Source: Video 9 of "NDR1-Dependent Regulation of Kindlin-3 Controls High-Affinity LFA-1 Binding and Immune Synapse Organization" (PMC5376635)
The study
The authors examine how signalling through Rap1 and the kinases Mst1/Mst2 relates to binding of the T cell integrin LFA-1 to ICAM-1 and to contacts between mouse T cells and antigen-presenting cells.

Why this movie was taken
It takes the question from artificial lipid bilayers into lymphoid tissue. Dendritic cells loaded with ovalbumin peptide (blue) were injected into mice; a day later brachial lymph nodes were sliced, and ovalbumin-specific OT-II T cells were applied to the cut surface in equal numbers: wild type (green, CFSE dye) and Mst1/Mst2 double knockout (red, CMTMR dye). The dyes label whole cells. Some objects look yellow or cyan; the legend does not explain these colours. Single panel, two-photon imaging, one frame every 15 s, printed clock 00:00 to 08:15 (min:s), field about 50 × 50 µm.

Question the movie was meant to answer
How do wild-type and Mst1/Mst2-deficient T cells move and interact with antigen-loaded dendritic cells in the same lymph node slice, and do the two differ?

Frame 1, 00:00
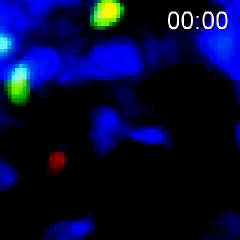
The scene is a search for antigen in lymph node. Dendritic cells display ovalbumin peptide on MHC class II, and OT-II CD4 T cells, which all carry a receptor for it, crawl among them. In other work, T cell receptor or chemokine signals activate Rap1, which works with Mst1/Mst2 to promote LFA-1 binding to ICAM-1. This adhesion helps a crawling T cell slow down and hold a contact long enough to signal. Because wild-type and double-knockout T cells share one slice, the movie can test whether losing the kinases changes movement, contact or both.

At the start, dendritic cells form a crowded group of large, partly merged bodies, with smaller, separate ones beyond it. One CFSE-labelled wild-type T cell, elongated and about 8 µm long, already lies against this group, its signal overlapping the dendritic label at one end. That fits a contact, though cells stacked in depth would look similar. A second wild-type cell sits near the group without clear overlap; its mixed signal could be dye spillover, so I tentatively call it wild type. A mixed-signal object among the dendritic cells is less certain. The one CMTMR-labelled knockout cell is small, dim and free of visible dendritic contact, perhaps only partly in the imaged plane. A single frame cannot reveal motility or contact duration.

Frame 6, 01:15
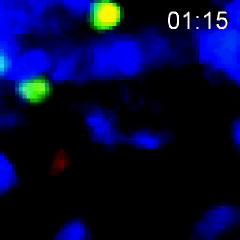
The wild-type T cell beside the dendritic group is crawling along its edge rather than staying fixed at one spot. It contracts, bends around the nearest dendritic body, then extends and rounds up about 3–4 µm from its starting place, roughly 3 µm/min net. Such shape changes suggest actin-driven crawling, with LFA-1–ICAM-1 bonds probably forming and releasing as it scans for peptide–MHC. Dendritic signal overlaps different parts of the cell in turn and is weaker at the end, fitting a shifting contact or a dendritic process above or below it, rather than a stable synapse.

The second wild-type cell stays rounded and almost in place, and here the dendritic cells close the distance: the margin of the large dendritic cell spreads some 2–3 µm and meets the T cell at 01:00, with little overlap. Because the pause came before the touch, it need not mean antigen recognition. The knockout cell lengthens and shortens but wavers by only 1–2 µm, with little net travel and no visible dendritic contact. That could reflect weak adhesion or guidance, but its dimness may mean it is mostly out of plane. With one wild-type cell also stationary, no genotype difference is established yet.

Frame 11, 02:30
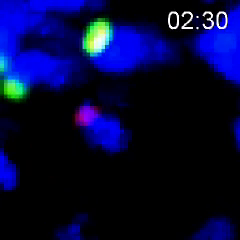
The knockout T cell can crawl and reach a dendritic cell without Mst1/Mst2, so its earlier wavering no longer suggests a basic motility defect. After a slow start it lengthens, points a thin extension toward the small dendritic body, then covers about 9 µm in 30 s (roughly 18 µm/min), touching it by 02:15. At 02:30 the cell is compact and its signal overlaps the dendritic label, fitting a new contact or, less likely given this approach, stacking in depth. Actin-driven crawling probably suffices here; whether LFA-1 can hold the contact is untested. Its partner is reshaping too: two dendritic bodies joined by a thin bridge draw together from 01:45 into one compact body, perhaps a retracted lobe or a merged neighbour.

The previously paused wild-type cell elongates and moves about 5 µm onto a large dendritic body, where it has stayed since about 02:00. This fits adhesion with synapse formation possibly beginning. Its mixed signal fades en route and is strongest where CFSE is brightest, as in the other wild-type cell, so spillover is likely. That other cell turns round and slides 4–5 µm back the way it came, ending close to its starting place: it patrols a short stretch of the dendritic group rather than travelling along it. Contact duration is now the useful comparison.

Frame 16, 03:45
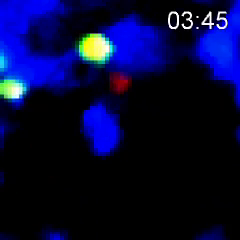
The knockout T cell lets go of its dendritic cell while the wild-type cells stay with theirs, the first visible difference in how long contacts last. The knockout cell keeps crawling, stretching off the small dendritic cell until only its rear touches at 03:00. It is clear by 03:15, after about a minute of contact, having covered about 9 µm in 45 s. It then slows to about 3 µm/min, rounding within about 1 µm of the large dendritic cell's margin without clear overlap, so a second encounter may be starting. The small dendritic cell hardly moves, so the T cell's own motility broke the contact. Too few durable LFA-1–ICAM-1 bonds probably let traction win, but ordinary brief scanning or scarce peptide there could do the same.

The wild-type cell on the large dendritic cell shifts about 2 µm, rounds up by 02:45 and then barely moves, consistent with arrest and a possible synapse. Its mixed signal has strengthened along with its brightest CFSE, again as spillover would. The other wild-type cell continues its short back-and-forth movement, now within 1–2 µm, against the dendritic group.

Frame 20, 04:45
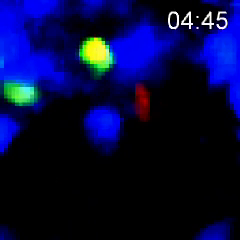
The knockout T cell lingers at the large dendritic cell, then starts to leave. It creeps around the edge at about 5 µm/min until 04:15, its near end overlapping the faint dendritic margin at 04:15–04:30. It then lengthens to about 7 µm and crawls off at 8–9 µm/min, about 6 µm from its 03:45 position. Counting from 03:15, it has been within about 1 µm of this margin for about a minute and a half, longer than its first contact. So the cell can slow at a dendritic cell, perhaps even sense it, but does not settle. That weakly supports the idea that without Mst1/Mst2 too few LFA-1 bonds last to turn a touch into arrest; with one cell, failure to detect peptide is equally possible.

The wild-type cell beside the large dendritic cell shifts only about 1 µm, still abutting it after more than two minutes, although its overlap with dendritic label shrinks from 04:15, so the contact area may be falling. From 04:30 it shows a short, CFSE-only protrusion, suggesting that its actin stays active while its body is held.

The other wild-type cell drifts back until 04:15, then slides about 3 µm along the dendritic group again, its front overlapping dendritic signal. So wild-type contact can be mobile, and persistence differs here more than motility.

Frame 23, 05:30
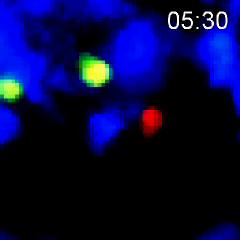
The wild-type cell beside the large dendritic cell is now crawling while in contact, so my earlier reading of arrest was too strong. The CFSE-labelled protrusion seen at 04:45 pointed along the dendritic edge. The cell stretches that way by 05:00, then rounds up about 3–4 µm farther on, trailing a short rear extension. Its flank keeps a thin overlap with dendritic signal, as if LFA-1 bonds form ahead and release behind: a mobile contact rather than a fixed synapse.

The other wild-type cell turns back after 05:00, its tip still bright with dendritic label at 05:15, and retraces 2–3 µm, partly leaving the field. This is another leg of its patrol over a few micrometres of the dendritic group. It too gains mixed signal, which favours dye spillover over mixed genotype.

The knockout cell is now clear of the large dendritic cell and covers about 4 µm more, shortening and brightening, probably as it rises into the imaged plane. The small dendritic cell extends a faint process that comes within about 1 µm of it at 05:30, so a touch is possible but no sustained contact is shown. The difference remains persistence of contact, not ability to move.

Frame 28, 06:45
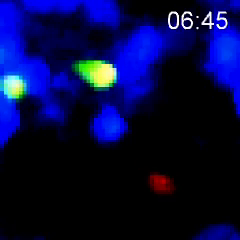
The Mst1/Mst2-deficient T cell now migrates freely, having left the dendritic cells, while both wild-type cells stay beside theirs. The knockout cell covers about 13 µm in 75 s, roughly 10 µm/min, on a fairly direct path into space without visible dendritic signal. That is near the average speed of T cells in other lymph node studies (PMC4865483), so this cell's actin motor works well at the moment. Other work found Mst1 necessary for optimal T cell motility in lymph nodes (PMC4865483), so one fast run does not rule out a milder defect. The cell is dimmest at 06:30, probably from a change of depth or shape.

The wild-type cell by the large dendritic cell has stopped sliding again and stays within about 1 µm. Its body presses on the dendritic edge, with more overlap than at 05:30, while a CFSE-only extension on the far side shortens and regrows, reaching 3–4 µm by 06:45. This fits adhesion holding one side, probably through LFA-1, while the free end stays active, perhaps as a uropod.

The other wild-type cell returns 1–2 µm, regaining overlap with dendritic signal from 06:00, so its backing off was not lasting detachment. A further CFSE-labelled cell shows its edge at the field border around 05:45–06:00 and is soon gone, so not every wild-type cell need be parked. The contrast still rests on one knockout cell.

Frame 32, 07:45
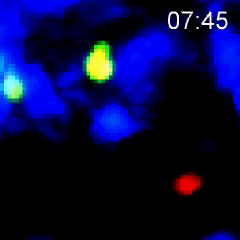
The wild-type T cell beside the large dendritic cell may be loosening its grip without leaving. Its far-side extension is gone by 07:00, the body shifts about 2 µm along the dendritic edge, and at 07:45 a new CFSE-rich protrusion points along that edge, about a right angle from the old one. This looks more like actin-driven probing than the uropod I suggested. Overlap with dendritic signal is broad until 07:30 and drops by about half at 07:45, while the two margins still abut, so LFA-1 bonds may be releasing, or the contact may be turning out of plane. The other wild-type cell stays within about 1 µm, still overlapping dendritic signal.

The knockout cell slows, covering 5–6 µm in the minute; it rounds around 07:15–07:30, then lengthens and moves on, touching no visible dendritic cell. It can therefore pause with no dendritic partner in view, so its pauses are not by themselves evidence of recognition.

Dendritic cells also reshape: the small one spreads sideways and one between the wild-type cells extends a lobe, so changing contact need not come from T cells alone.

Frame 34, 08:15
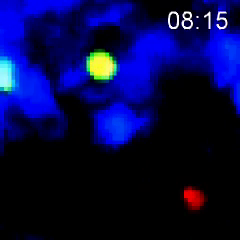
The wild-type T cell by the large dendritic cell withdraws its protrusion and keeps its place. By 08:00 the CFSE-rich extension is gone and the cell is round; by 08:15 it has shifted less than 1 µm, its margin still against the dendritic cell with a modest overlap. The loosening at 07:45 was therefore not detachment: probing failed to become travel, probably because LFA-1–ICAM-1 bonds and receptor signalling restrain it, though a pause would look alike. It has now stayed beside this dendritic cell for about six minutes.

The other wild-type cell slides at least 2 µm along the dendritic group, mostly by 08:00, overlapping dendritic label more fully while partly leaving the field. The knockout cell extends a dim front, then turns sharply, covering 3–4 µm without visible dendritic contact.

The movie thus shows wild-type cells staying with dendritic cells, sometimes mobile, while a motile knockout cell touches one for about a minute, lingers at the edge of another and leaves both. This fits Mst1/Mst2 supporting contact persistence, but one knockout cell cannot establish it.

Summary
OT-II T cells find peptide-bearing dendritic cells by crawling. To stay, they must balance actin-driven traction against adhesion, which in other work depends on T cell receptor or chemokine signals, Rap1, Mst1/Mst2 and LFA-1 binding to ICAM-1. One wild-type cell remained along the dendritic group from 00:00 to 08:15, sliding back and forth over about 5 µm and at times partly leaving the field. A second, probably wild type because its mixed signal is strongest where CFSE is brightest, as spillover would be, paused until a dendritic margin reached it at 01:00, then moved onto the large dendritic cell at about 02:00. It stayed there for some six minutes, crawling along the edge around 05:00–05:30 and extending and withdrawing protrusions. Its overlap was thin around 04:30–05:45 and again from 07:45, but it never separated. These were probably mobile contacts rather than fixed synapses.

The knockout cell wavered, then covered about 9 µm in 30 s to touch a small dendritic cell at 02:15. It was free by 03:15, crept along the edge of the large dendritic cell until about 04:45, then crawled into space without visible dendritic signal, about 29 µm net from its start.

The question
The movie answers partly. The knockout cell moves well: it reached about 18 µm/min in its fastest 30 s and ended farther from its start than either wild-type cell, although Mst1 is reported necessary for optimal motility in lymph nodes (PMC4865483). It reaches one dendritic cell (02:15) but leaves after about a minute (03:15), then stays within about 1 µm of a second for about a minute and a half (03:15–04:45), slowing but not settling. The wild-type cells stay beside dendritic cells for minutes, still there at 06:45 and 08:15, though they slide. So the visible difference is contact persistence rather than ability to move, as expected if Mst1/Mst2 support LFA-1 adhesion. In the study's companion movies, T cells given control antibody also stay with a dendritic cell for minutes, while a T cell with LFA-1 blocked shuffles along one dendritic cell for over two minutes and moves on. One knockout and two wild-type cells (a third only glimpsed), uneven dendritic density and possible overlap in depth prevent a firm genotype conclusion. Eight minutes is also short: another study counted OT-II contacts as stable only from 20 min, and found these fewer, but briefer arrests intact, when dendritic cells lacked ICAM-1 and ICAM-2 (PMC6682365). LFA-1, calcium and synapses were not imaged.

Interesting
Wild-type contact stays mobile: the cell beside the large dendritic cell slides 3–4 µm by 05:30 and sends protrusions in several directly observed bouts, yet remains, and the other patrols back and forth along its group. This could mean that bonds turn over while signalling continues, as in a kinapse. I am fairly sure of the movement and unsure of the signalling; a calcium reporter with LFA-1 blockade would test it.

The knockout cell switches from wavering to a rapid run straight at a dendritic cell (02:00–02:15). This might be chemokine guidance independent of Mst1/Mst2, or chance. Confidence is low; many tracks compared with random walks, with CCR7 or other chemokine receptors blocked, would tell.

Dendritic cells reshape and may make contacts themselves: a margin spreads 2–3 µm to meet a paused wild-type cell by 01:00, two bridged bodies draw into one compact body at 01:45–02:30 as the knockout cell arrives, and that body grows a side process by 07:30. I am fairly sure that outlines change and unsure why, or whether the two bodies were one cell; membrane-labelled dendritic cells imaged in volume, with and without peptide, would test it.

